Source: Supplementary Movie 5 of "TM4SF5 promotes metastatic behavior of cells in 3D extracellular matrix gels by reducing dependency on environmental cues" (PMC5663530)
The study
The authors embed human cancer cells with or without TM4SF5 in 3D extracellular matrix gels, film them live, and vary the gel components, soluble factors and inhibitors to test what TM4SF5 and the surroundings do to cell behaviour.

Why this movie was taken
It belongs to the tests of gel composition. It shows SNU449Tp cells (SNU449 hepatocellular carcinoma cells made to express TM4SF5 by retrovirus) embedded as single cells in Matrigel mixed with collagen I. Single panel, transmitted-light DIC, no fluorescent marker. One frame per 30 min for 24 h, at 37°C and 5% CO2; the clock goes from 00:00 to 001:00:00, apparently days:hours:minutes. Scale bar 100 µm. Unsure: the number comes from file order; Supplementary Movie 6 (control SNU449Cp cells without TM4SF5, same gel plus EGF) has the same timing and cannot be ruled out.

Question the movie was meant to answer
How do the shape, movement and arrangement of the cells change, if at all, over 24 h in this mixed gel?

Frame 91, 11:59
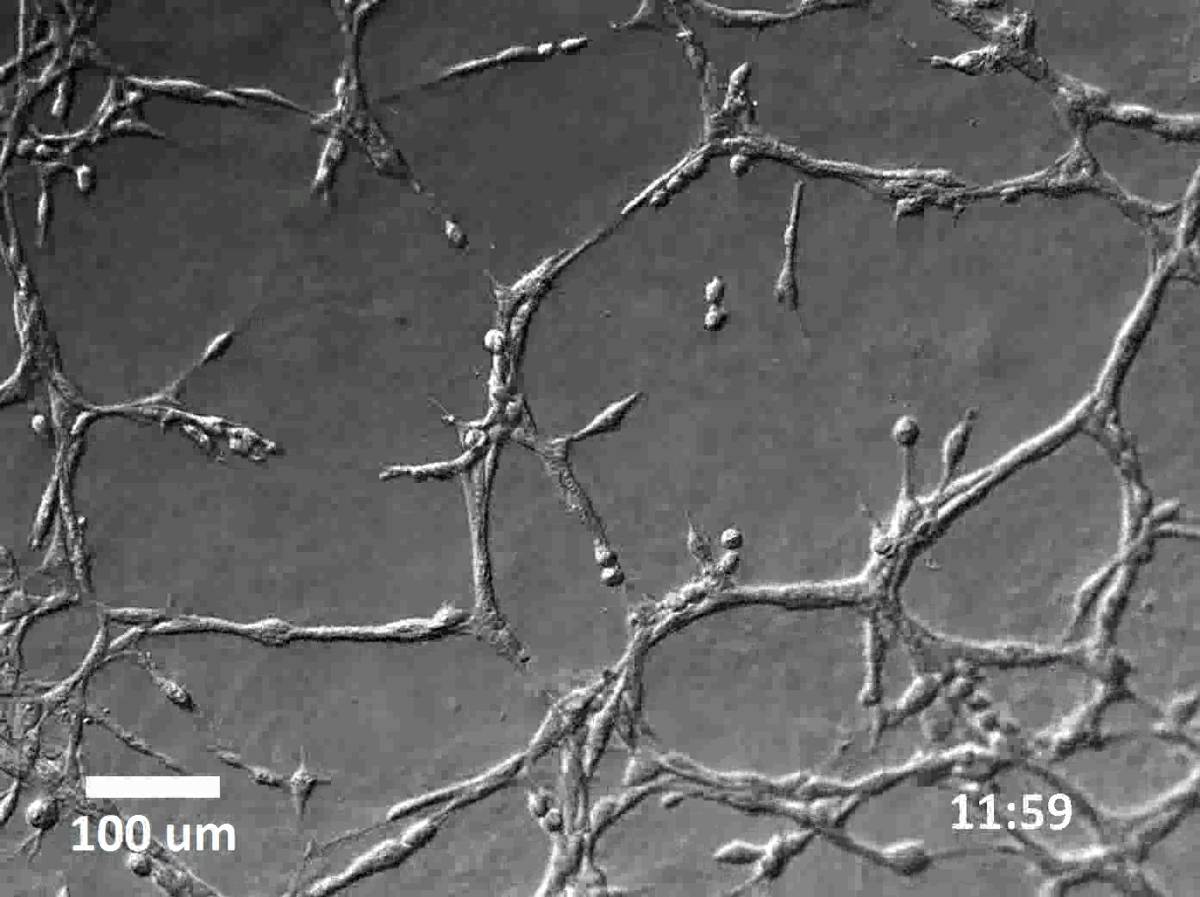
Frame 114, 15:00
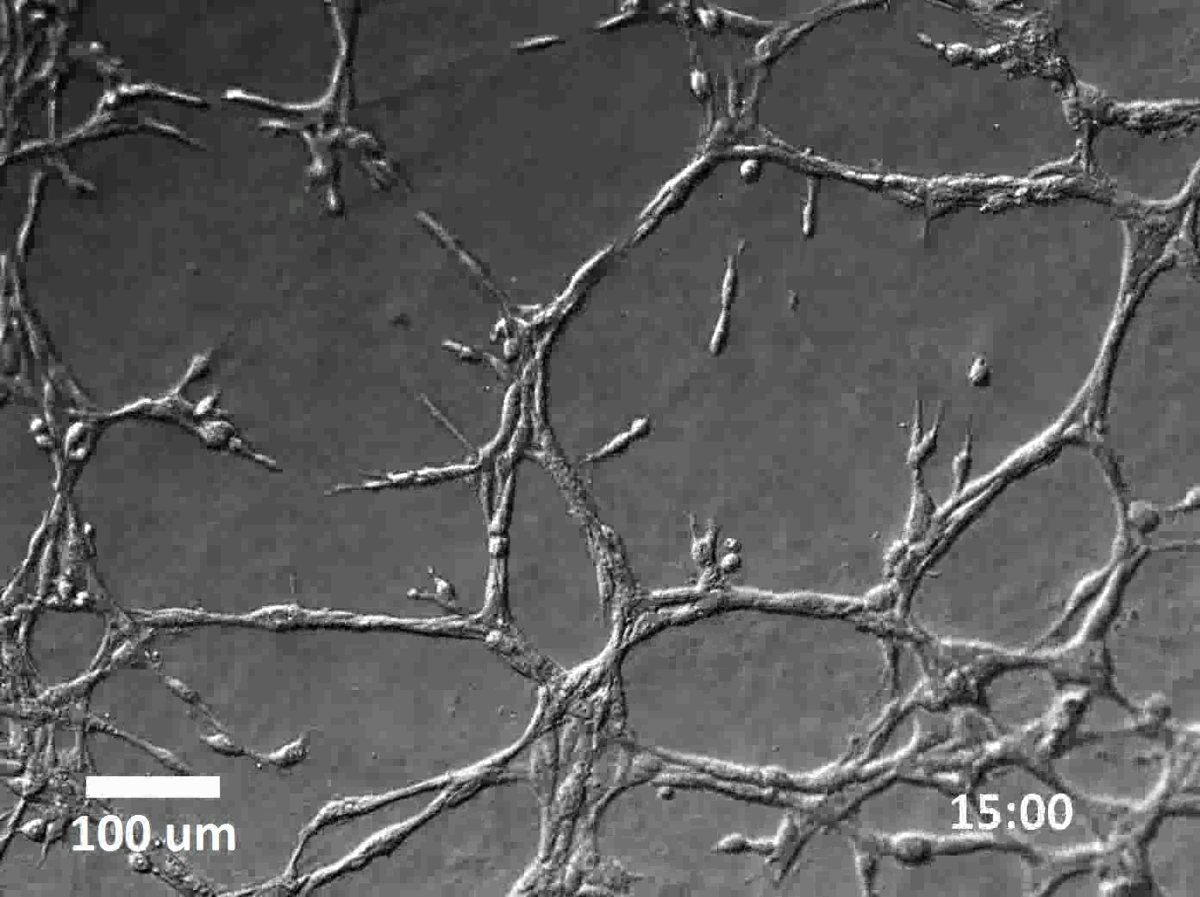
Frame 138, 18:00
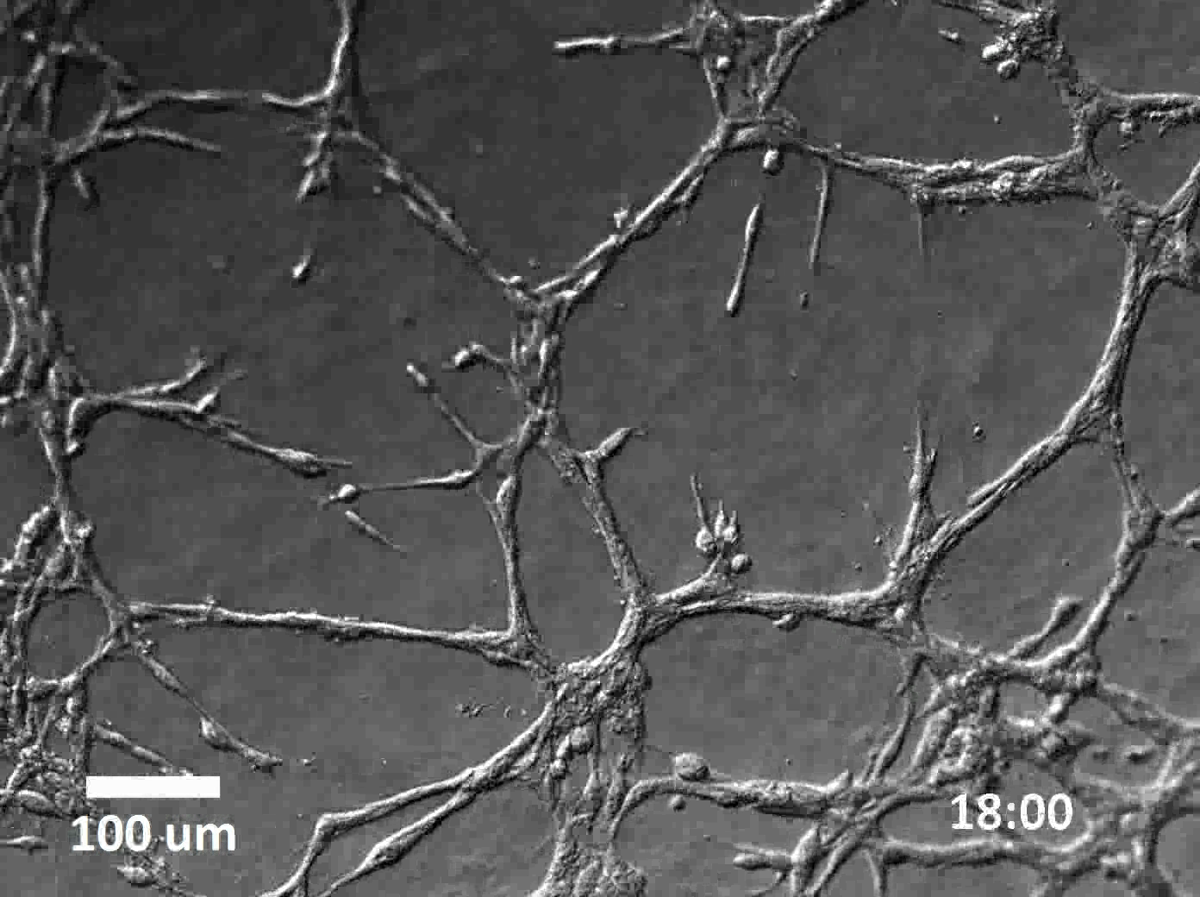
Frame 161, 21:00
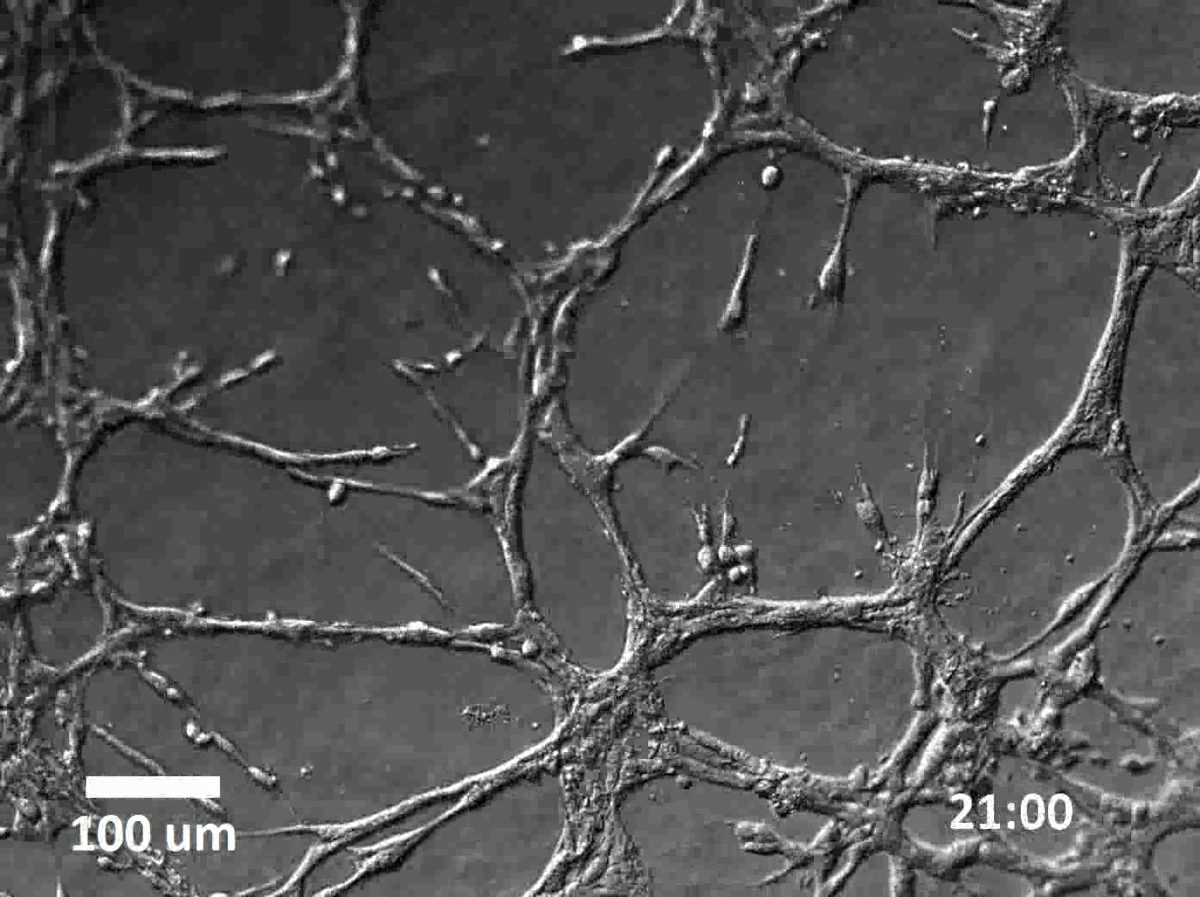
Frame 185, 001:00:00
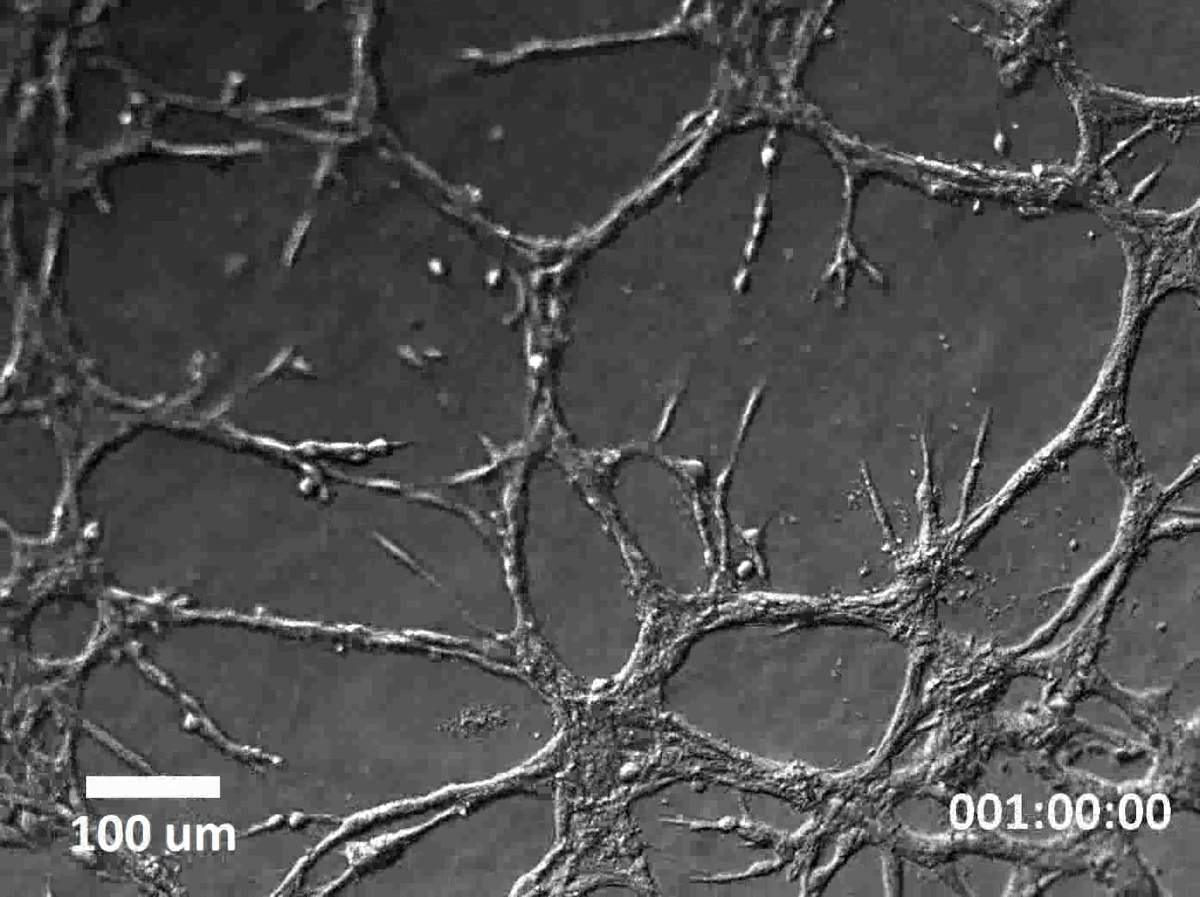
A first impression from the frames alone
A cord-free gap keeps a faint line that cells leave and re-enter for hours. After the cord here let go, a faint straight line remains visible at about 15:00 to 15:30. Cells occupy part of the gap by 20:00 to 20:30, leave by 21:00, and extend again along the same line at 22:30 to 23:00. Repeated use of one line after cells withdraw is the best case here for path memory stored outside the cell bodies. Bundled collagen, deposited matrix or a long membrane tether could each hold it. Permanent collagen bundling by traction is known from other work, but this film does not identify the material.

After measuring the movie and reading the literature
Cells shuttle across one gap between network hubs
In one gap of a liver-cancer cell network, cells pulled back and returned three times within about ten hours, roughly along the same path, but the film cannot show whether a strand, a remembered trail or simply the positions of the two ends brought them back.

What made the cells return is untested. The film has no collagen or membrane label, nobody cut the line, and I did not measure how often a free tip re-extends on its own line. The one check possible in the vacated stretch is mixed.

What is seen is one gap of about 270 µm between two hubs of an SNU449Tp network. Its cord began to break at about 11:30-13:00. With 49 real time points, 30 min apart, the stretch 71-127 µm from the left hub empties at 14:30-15:00, 18:00 and 21:00-22:00, and cells return after 3 of 3 withdrawals. The first reader saw the last of these. Positions agree within SD 1-5 µm over 12-24 h, well under a rounded cell's width. Yet return 1 began about 5-12 µm to one side, and the tip leaves the path at 24:00, so 2 of 3 returns start on the earlier path.

A faint edge next to the left hub is real against empty gel at 5 of 5 clean times from 14:30. Five earlier times also pass, but there the window touches or nearly touches the cord tip, so that the line came before the break is by eye only. In the vacated stretch an edge beats the null at 3 of 4 empty times, two narrowly, and lies several pixels off where cells then went. Compression leaves 52-100% of pixels there nearly unchanged between time points.

Cells and the right-hand strand shift sideways together (r=0.86, n=17), as on a taut strand. But without the four bowed points at 15:00-16:30 the correlation is only about 0.37, and cells sit to one side of the chord at all 17 points. I therefore hold a physical strand only as the likeliest reading (0.55), ahead of pure geometry and a fixed trail.

Elsewhere, 1 gap in Movie 6 seems to open and close twice on nearly one line (by eye). Movies 2 and 8, sampled at six frames each, have no comparable gap.

In the text passages, Figs 3 and 4 and the supplementary text, the source paper reports the networks but not this. The nearest paper opened, PMC6327038, already shows cells bundling matrix into strands between neighbours and following organised fibres. Left as new is the repeated emptying and refilling of one gap. Labelled collagen and membrane, cutting during an empty spell, and a free-tip null over many gaps would decide.

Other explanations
1. Geometry only: a cord tip and cells between the same two ends point the same way. FOR: only one gap, no free-tip null, middle line not reliably seen, scatter halves about a chord. AGAINST: left faint edge beyond the tips at 5 of 5 clean times. Likelihood 0.25.
2. Fixed trail or path memory left in the gel. FOR: 3 of 3 returns, SD 1-5 µm; without the bowed points the path hardly moves. AGAINST: bowing with the right strand at 15:00-16:30, return 1 starting off the path, tip leaving it at 24:00. Likelihood 0.2. That the persistent left part was never covered by cells is weaker than I first wrote: a cell lay near it at 2:30-3:00 and a tip at 4:30-5:00, and the occupancy detector fires on patches 30-40 µm from the hub at about 9:30-13:00, which could be a thin process.
3. Membrane tether within the strand reading (no matrix bundle). FOR: tapering tails, 30-60 min exits. AGAINST: long extent and hours of visibility, weakened by codec. Not separable from matrix.
4. Codec residue. FOR: checks. AGAINST: left edge still 1.53 and 1.21 at 14:30 and 20:00, when 44-48% of pixels changed; no null at 20:00. Likelihood about 0.1 for the left edge, 0.4 for the middle edge at 21:00-22:00; it does not explain the cells returning.
5. Cells leaving focus instead of the gap: not excluded for single disappearances; light level falls 88 to 55 and focus changes by eye.

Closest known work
NEAREST, opened (passages): PMC6327038. Endothelial cells on Matrigel and synthetic fibres recruit and bundle matrix while networks form; aligned fibres span neighbouring cells over up to 300 µm; reseeded cells keep a network-like form by contact guidance on pre-organised stiff fibres. Left as new: only the repeated emptying and refilling of one gap by tumour cells, 3 returns in 1 gap; a strand was not shown here.
PMC8257581 (opened, passages): MDCK cells oscillate on printed 1D lines in their own footprint; differs: 2D printed track, single cells.
PMC8956187 (opened, passages): single HT-1080 cells align collagen that supports their own persistence; differs: no return to a vacated strand in the passages read.
PMC10431708 (opened, passages): membranous tracks of fibroblasts guide cancer cells; differs: two cell types.
PMC11118126 (opened, passages): smooth muscle cells on Matrigel + collagen I migrate and form branches by traction; no re-entry in the passages read.
PMC5635002 (not opened, search opening only): irreversible remodelling of collagen gels by traction.

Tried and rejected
Global registration did not follow the local motion (up to 15 px field shift) and was dropped for raw coordinates. A first null was contaminated by debris and cells, replaced by 60 cell-free windows per frame. A keyframe check was impossible: the AVI is not in the sandbox. The first SD map had invalid values, redone in a check. One script failed, rerun as a check. On re-checking, my earlier claims that the moving path argues strongly for a taut strand, and that the line precedes the break by measurement, were withdrawn: the first rests mainly on four time points, the second on windows that touch the cord tip.

